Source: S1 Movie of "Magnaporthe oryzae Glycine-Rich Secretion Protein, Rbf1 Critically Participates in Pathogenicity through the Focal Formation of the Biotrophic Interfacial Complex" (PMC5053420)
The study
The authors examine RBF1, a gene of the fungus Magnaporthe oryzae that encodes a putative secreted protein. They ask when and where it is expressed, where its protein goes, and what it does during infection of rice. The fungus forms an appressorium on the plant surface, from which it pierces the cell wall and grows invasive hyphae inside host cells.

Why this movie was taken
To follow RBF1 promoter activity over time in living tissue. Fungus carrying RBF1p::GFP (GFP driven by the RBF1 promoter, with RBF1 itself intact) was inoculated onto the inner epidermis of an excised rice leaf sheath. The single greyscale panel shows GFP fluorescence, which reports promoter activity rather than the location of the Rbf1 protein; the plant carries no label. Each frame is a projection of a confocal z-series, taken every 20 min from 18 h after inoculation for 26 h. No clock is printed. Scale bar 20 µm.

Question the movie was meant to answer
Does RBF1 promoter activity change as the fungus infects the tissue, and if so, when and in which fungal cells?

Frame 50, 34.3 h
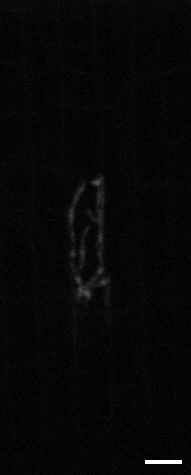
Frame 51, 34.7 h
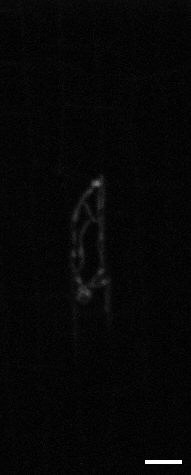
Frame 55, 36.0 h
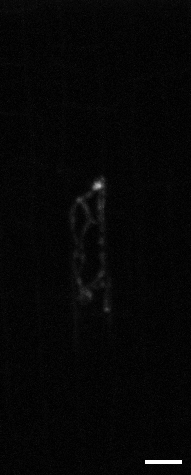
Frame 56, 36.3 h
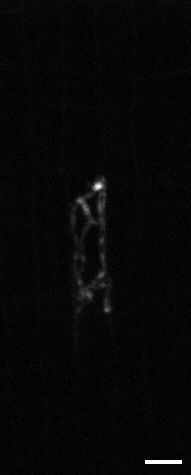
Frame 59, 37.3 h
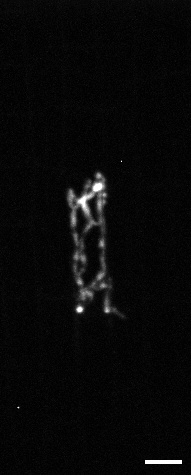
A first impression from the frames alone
Tips that reached the cell ends at different times leave almost together. Frames show the first hypha reaching the slanted end wall by about 33.3 h, the second by 34.7 h and the third branch reaching the opposite corner by 35.0 h. All then stall. Their outgrowths past the cell outline begin within about an hour of each other: third-branch stub at 37.0 h, bud beyond the knob by about 37.0-37.3 h, finger thread by 38.0 h. Dwell times therefore range from roughly 2 to 4 h, but departure is nearly synchronous across about 70 µm. Inference: a cell-wide or colony-wide event, such as host vacuole collapse, loss of host viability or a shared fungal signal, may release the tips, instead of each tip running its own timer. Rupture of the host vacuole before spread is known from other infections but is not visible here.

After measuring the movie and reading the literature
Blast fungus pauses, then leaves both cell ends
In one infection, hyphae that had reached opposite ends of a rice cell 1.7 h apart stood still, visible growth almost stopped for about an hour, and both ends then sent hyphae into neighbouring cells within about 20-40 minutes of each other; in the only other movie, exits were probably hours apart, and the cause was not tested.

What cannot be tested comes first. Neither movie labels the host vacuole, host viability or the fungal cycle, so the proposed cause, an event across the cell or colony, remains an inference.

The rice blast fungus fills its first cell before crossing into neighbours. The observation holds at two wall sites in one infection. Hypha 1 stops at the slanted end wall at 33.0 h and branch 3 at the opposite end, about 73 um away, at 34.7 h. New hyphae appear beyond the wall at the lower right at 36.7-37.0 h and beyond the knob at about 37.0-37.3 h. Waits of about 4 h and 2 h thus end 20-40 min apart. Dimming later frames to the earlier signal level shows that threads of 37.3 h size would have been seen before; smaller stubs would not.

Several measurements go against a general release. The left finger is a new bud, not a held tip. Other exits continue to about 39.7 h. One tip reaches the bottom wall at 36.3-36.7 h and never leaves by 44 h.

A further measurement adds a pause. Brightness-matched new area falls from 428 pixels per hour at 35.0 h to zero at 36.3 h and returns to 511 by 38.0 h. It holds at three thresholds, and growing intervals dimmed to the same level remain detectable. It misses small features: one new tip is just visible at 36.3 h. Promoter signal rises throughout the network at that time.

The PWL2 movie does not repeat the synchrony (0 of 1): a probable bottom exit at 32.5 h, upper exits at 36-38.5 h. Its bottom wall is inferred. It nearly stops growing before its first exit, but also stops again at 35.0 h, so pauses are not specific to exit.

The nearest published account is Jones et al. 2021: hyphae packed against walls do not cross until at least 1 h after vacuole rupture, and the first crossers come from those hyphae. A gate that permits crossing without synchronising it suits both movies. Their hyphae keep dividing after rupture, which fits the pause less well. Chance agreement between two sites remains a real rival, as does a fungal restart signal. The projection covers only the outer half of the cells.

The source paper reports the re-induction and Fig 1B shows outgrowths at both ends, but the passages read give no arrival, pause or exit timing. This is a modest new case of a known kind, from one infection; the authors' other 18 RBF1 movies, if shared, could test it.

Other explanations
1. Chance agreement of independent local timers (about 30%). FOR: only 2 held sites; S2 exits scatter over about 6 h; tip GFP rises locally after each arrival (knob from 34.3 h, lower-right from 35.0 h) while the rest dims. AGAINST: shared near-stop and restart. No usable statistic with two sites.
2. Fungus-intrinsic colony-wide pause and restart (about 15%). FOR: new branches inside cell 1 and a new tip to the bottom wall start with the exits, promoter rises network-wide at 36.3 h. AGAINST: S2 stops and restarts more than once, and restarts at one end only; no fungal marker.
3. Visibility (about 5%): earlier pegs hidden by low GFP or depth; projection covers only the outer half of the cells and stubs of 36.7-37.0 h size fall below detection when dimmed. AGAINST: threads of 37.3 h size would have been seen.
4. Drift, focus, duplicates (<2%): no duplicate frames, shifts of about 2 px at most per hour.

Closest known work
PMC8248803 (Jones 2021, passages opened), nearest: hyphae packed against walls do not cross for at least 1 h after vacuole rupture and host death; the first to cross came from those hyphae; EIHM loss is local, not global. Same: a cell-level event before exit and waiting at walls. Differs: growth continues after rupture; no per-tip arrival and exit times at two ends in the passages read.
PMC4694143 (Mochizuki 2015, passages opened; same imaging method): vacuole shrinks over 2-3 h to collapse as the fungus colonises neighbours.
PMC4802709 (passages opened): first cell dies as fungus spreads.
PMC8323886 and PMC11808454 (passages opened): swelling, pit fields and Pmk1-dependent crossing; dead tissue still needs local crossing structures.
PMC12164592 (passages opened): Pmk1-dependent PWL2 expression at crossing.
PMC8035637 (passages opened): PWL2 promoter falls in cell 1 and rises after entry to living neighbours.
PMC6281275, PMC10338429 (abstracts only, not opened).
Left as new: the two-end timing and about 1 h near-stop of visible growth, in one infection.

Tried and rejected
Rejected: duplicate frames and drift; the left finger as a held tip; release of every tip; repeat of synchrony in S2; low GFP as the sole cause of the measured pause (dimmed positive control). A drift script failed, replaced in a check. Pauses are not specific to exit: S2 stops again at 35.0 h. S2 is partly saturated. Its bottom wall is inferred from a persistent dim constriction at y~252-256 and the neighbour's end wall at y~256; if no wall is there, S2 is no clear counter-case, though its three upper exits still span about 2 h.

